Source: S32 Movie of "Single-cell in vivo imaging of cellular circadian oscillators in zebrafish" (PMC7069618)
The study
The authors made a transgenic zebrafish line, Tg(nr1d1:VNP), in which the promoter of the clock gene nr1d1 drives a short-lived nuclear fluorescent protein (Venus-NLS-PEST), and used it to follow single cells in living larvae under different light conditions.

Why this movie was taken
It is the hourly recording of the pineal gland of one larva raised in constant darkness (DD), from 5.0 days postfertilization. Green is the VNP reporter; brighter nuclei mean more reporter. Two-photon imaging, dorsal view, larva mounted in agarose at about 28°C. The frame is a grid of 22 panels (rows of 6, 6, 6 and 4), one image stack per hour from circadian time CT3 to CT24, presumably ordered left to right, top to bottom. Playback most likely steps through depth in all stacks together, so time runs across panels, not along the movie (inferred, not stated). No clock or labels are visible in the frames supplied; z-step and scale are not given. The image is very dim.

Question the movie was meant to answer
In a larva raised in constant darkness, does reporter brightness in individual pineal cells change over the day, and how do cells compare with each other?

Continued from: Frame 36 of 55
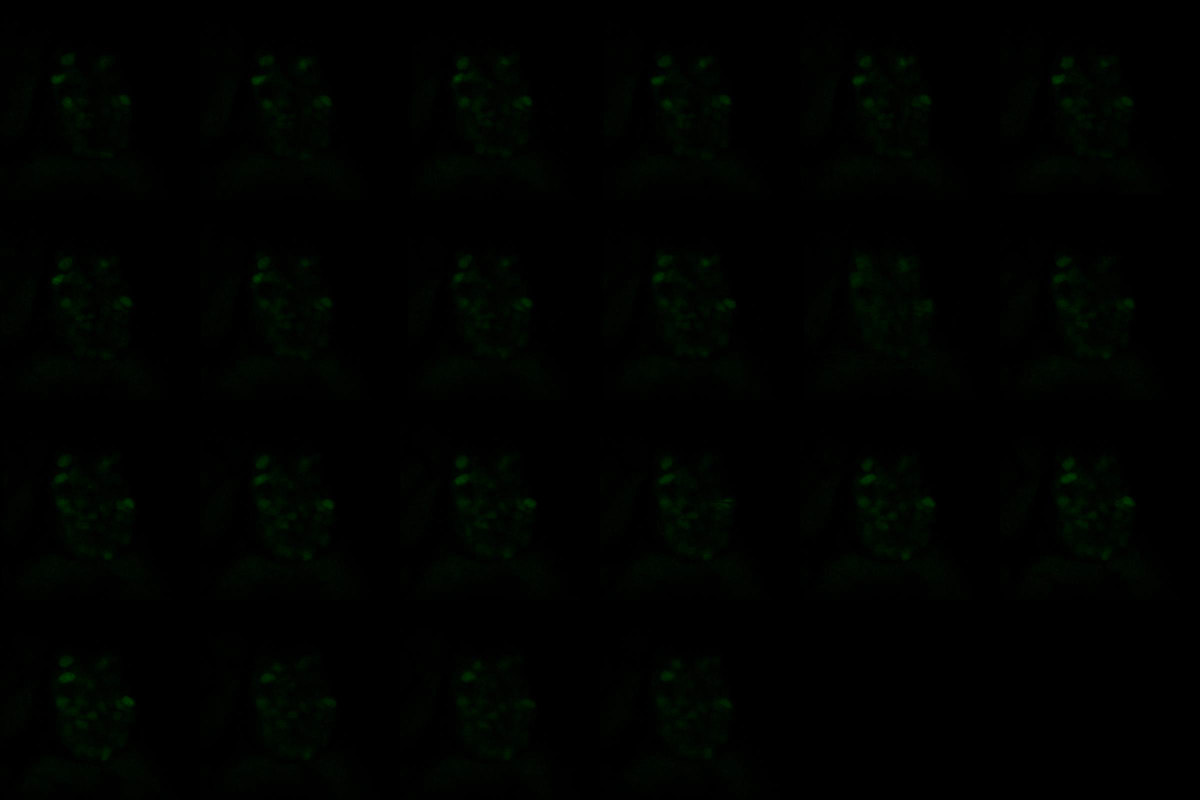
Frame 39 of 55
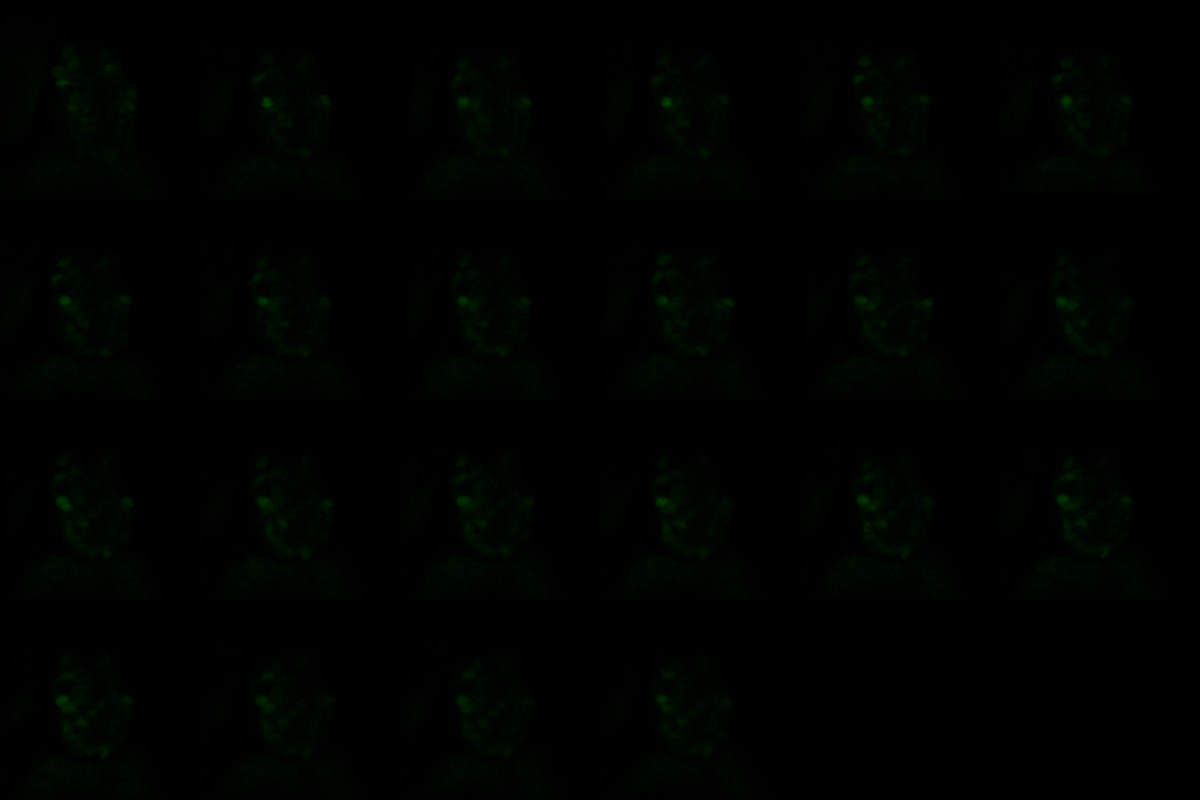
The pineal gland reveals another cell with a lasting high reporter level, on the two front cells' side and roughly level with the opposite edge cell. It was already visible in the preceding sections at most hours and now sharpens, compact and bright in CT4–CT8, still strong through CT21 and weaker in CT22–CT24. The front cells fade as the section leaves them.

This cell appears at nearly the same depth at every hour, while the opposite edge cell tends to come and go a section or two sooner in the later stacks. That fits a slight left–right roll of the larva, not opposite promoter rhythms.

The dim rear interior cells of CT4–CT8 have not sharpened with depth, which favours a real rise. Over the last few sections the brighter interior nuclei have been about 40–50% stronger in CT18–CT21 than in CT3–CT8, while the tissue behind the gland is only about 15% stronger. Better optics alone would be expected to lift both alike.

CT13 and CT18 recovered at the next section, as brief movement predicts; CT3 now blurs, probably likewise.

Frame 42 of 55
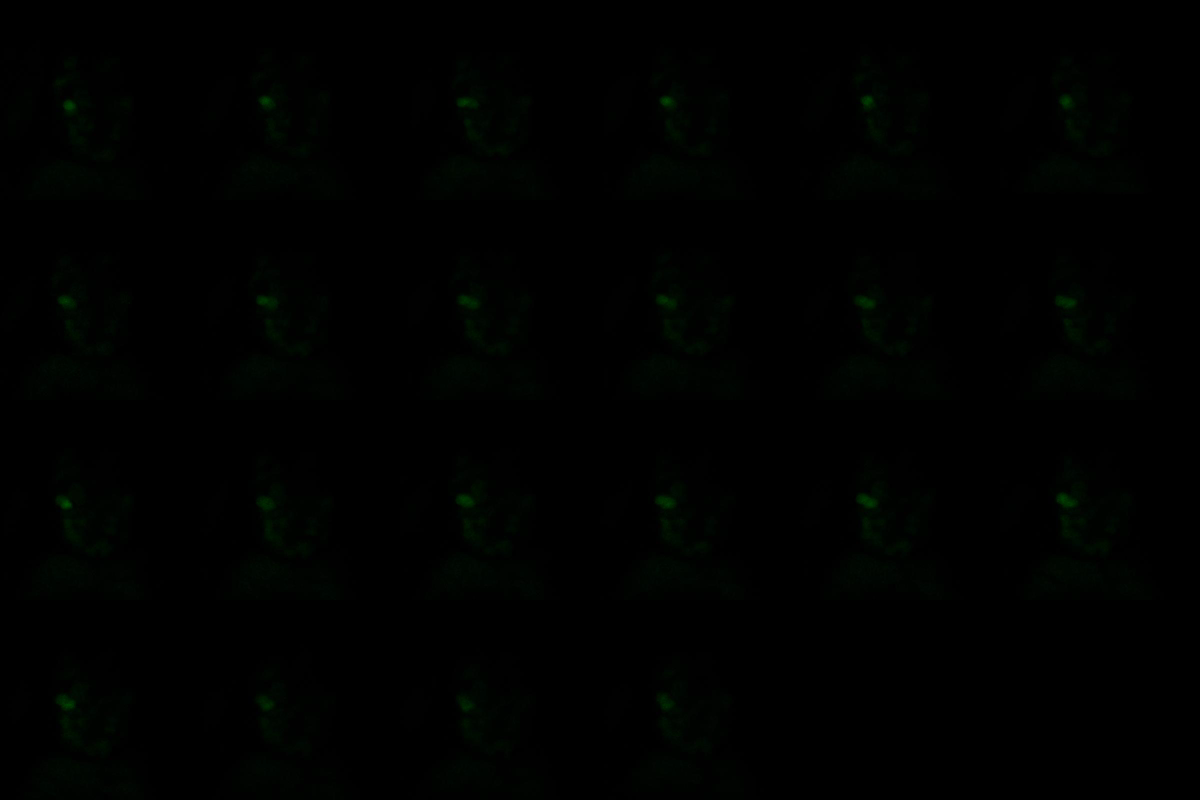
The pineal gland's last strong reporter focus at this depth is the edge cell on the two front cells' side, and it now appears to have a close neighbour. A second spot sharpens against its midline side, so the focus becomes elongated or two-lobed in CT5 and most hours from CT9 to CT21, and more faintly in CT22–CT24. They are probably two adjacent nuclei, although one obliquely cut nucleus is possible. Most early stacks still show one compact body. A later rise in the neighbour's promoter activity could explain that, but CT5 breaks the pattern, so tilt is at least as likely.

Both this focus and the residual tissue dim in CT22–CT24, leaving optics a possible cause. The opposite edge cell and interior nuclei fade at nearly every hour as the section passes beneath them. The rear cells of CT4–CT8 never brightened on the way down, which modestly supports a real interior rise by CT15–CT21. CT3 recovered at the next section, consistent with brief movement.

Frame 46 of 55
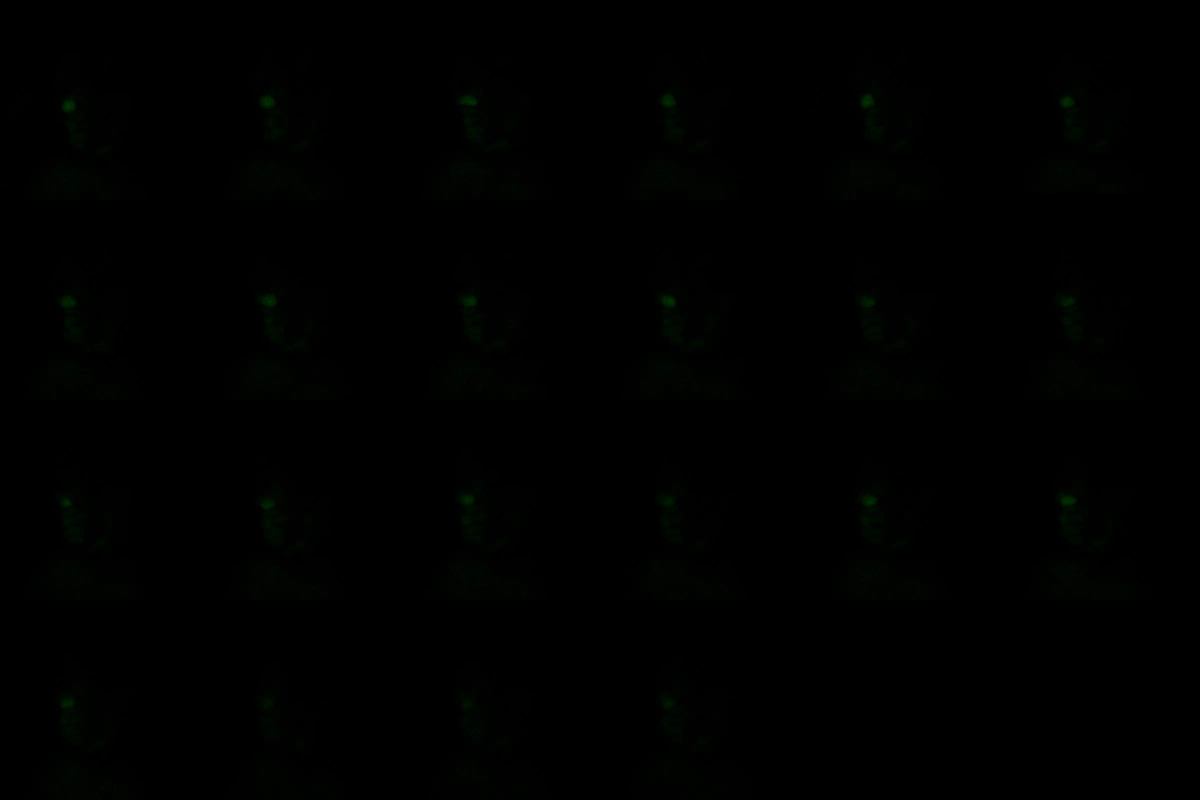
The pineal gland is down to its deepest reporter-positive cells: the edge focus and a short chain of dim nuclei running backward from it on the same side. The opposite edge and most of the rear rim fade at nearly every hour, so this lopsided remnant probably reflects gland shape or overall tilt, not rhythm.

The focus supports the idea of two neighbouring nuclei. In several later stacks, including CT15, CT20 and CT21, its outer part fades first and the midline-side part remains. In CT3–CT7 it is still compact and strong, or elongated in CT5. Those early stacks may now be cutting the neighbour that appeared sooner in later ones, favouring roll over a late promoter rise, but the two nuclei cannot be matched securely.

CT18 has dimmed while CT17 and CT19 stay brighter. A one-hour dip is more likely depth than clock, which warns against reading too much into CT22–CT24, again the faintest.

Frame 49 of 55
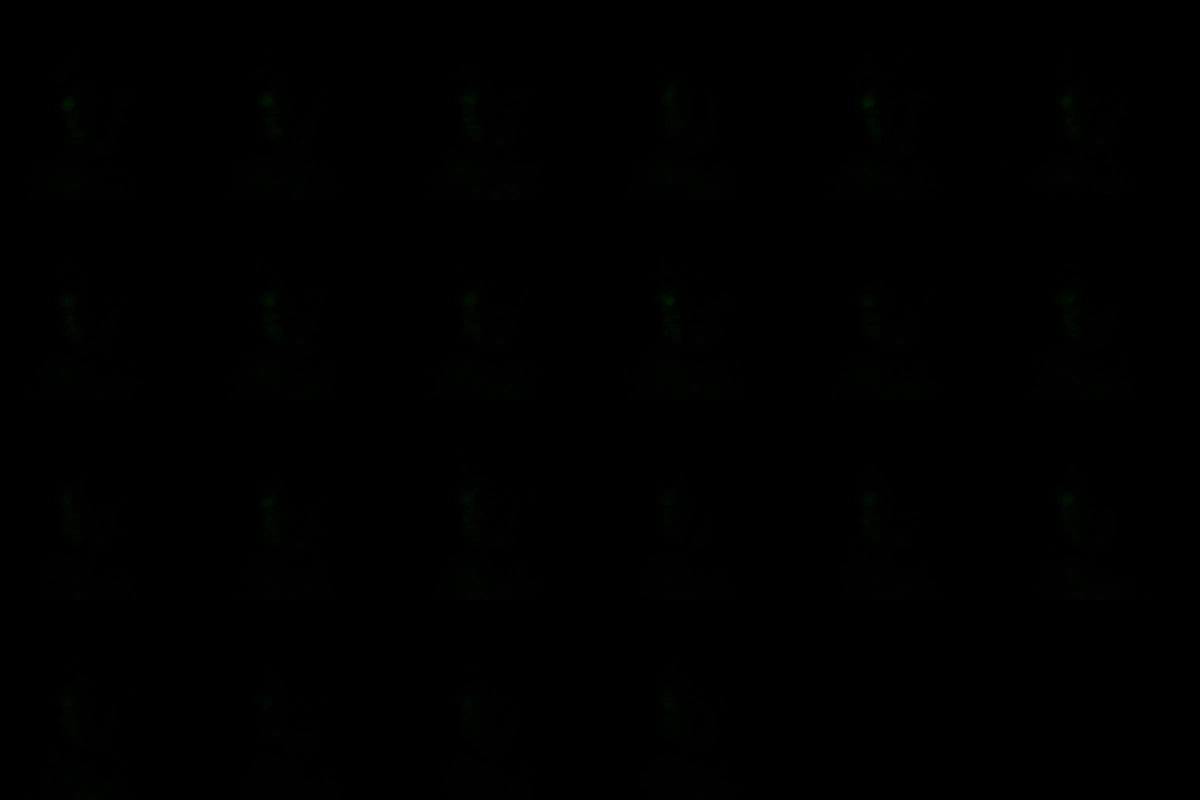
The pineal gland's last reporter focus is running out at every hour as the sections pass below its nuclei, and no new bright cell appears beneath it. This decline runs through depth, so it does not show the promoter switching off.

How long the focus lasts does not follow the circadian hour smoothly. It stays compact in CT3–CT4 and CT7–CT8 but is dimmer in CT5 and CT6, smeared in CT6, and in CT12 it outlasts CT11 and CT13. A clock-driven rise and fall should span several hours, so these short jumps probably reflect small shifts in depth or movement. They are also not what a simple early-to-late roll would give.

The chain of dim nuclei behind the focus fades too, as does the faint tissue behind the gland, so poorer signal at depth may add to the loss. CT22–CT24 remain among the dimmest, but that now says little about rhythm. The interior cells higher up still carry the better evidence.

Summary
Each pineal cell probably runs its own clock. In vertebrates generally, Clock–Bmal1 activates nr1d1 and delayed repression turns it down. The short-lived nuclear Venus should follow that promoter with some lag. This larva never had a light–dark cycle to set phase.

The movie most likely travels down through 22 hourly stacks (CT3–CT24), so changes between frames show depth and only differences between panels show time. Early blank panels (frames 5–15) were unsampled tissue. From frame 19 to 30, nuclei resolved and a bright front pair persisted at every hour. One compact round body just behind it (frames 15–25) was bright in CT3–CT10 and gone from every depth by CT11, while its immediate neighbours stayed. Frames 33–42 added front and edge cells, also bright throughout. Between them lay a mosaic of dimmer cells, which rose steadily from about CT10 to CT19–CT21. By frame 49 the last nuclei were passing out of the sections. The gland's clearest features were lasting inequality between cells and a slow, shared rise of the dimmer ones.

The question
This movie answers partly. Neighbouring cells clearly differ: the front pair and the edge cells stay bright across the hours while the interior stays dimmer. Reporter brightness also changes with hour. Following 55 nuclei to their brightest section, the dimmer ones gained about 55% (median) from CT3–CT8 to CT18–CT21 and the brightest about 30%, against about 11% in tissue behind the gland. Nearly all rose together and I saw no convincing case of neighbours peaking at opposite hours, although elsewhere per1b was found to cycle asynchronously in cells of embryos raised in darkness (PMC4009245).

The fall is not shown. At CT22 bright cells, dim cells and the tissue behind the gland all lose roughly a third within one hour; relative to that tissue the dimmer cells stay high. The drop is therefore probably mostly optical. A rise without a demonstrated fall could be half a shared rhythm or a developmental increase. Companion recordings do not settle this: another dark-raised larva, imaged every two hours, brightens over the series against a steady background, and a light–dark larva imaged hourly brightens by about two-thirds and levels off.

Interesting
1. A round body disappears between CT10 and CT11 (frames 15–25), losing at least four-fifths of its contrast in one hour. Destabilised GFP elsewhere has a half-life of 2–10 hours (PMC6359690), so promoter silencing alone is unlikely. The loss is fairly certain; death, clearance or departure of a cell, perhaps a non-pineal one, is a guess. Test with faster imaging, a pineal-cell label, a macrophage reporter and a death marker.

2. Dim interior cells change more with hour than bright cells (frames 30–39). Bright cells may have a high baseline with weak clock control, or background light may compress proportional changes. The difference is moderately certain, its cause is not. Track nuclei over several days, normalise to a constitutive nuclear marker, and compare with clock-disrupted larvae. Subtype markers and a second transgene insertion would test why some cells stay bright.

3. Small reporter-positive cells surround a dark oval space near the front (frames 23–26), which closes deeper down. It could be the pineal lumen, a vessel or reporter-poor cells. The recurring space is moderately certain, its identity is a guess. Test with membrane, vascular and pan-nuclear labels.

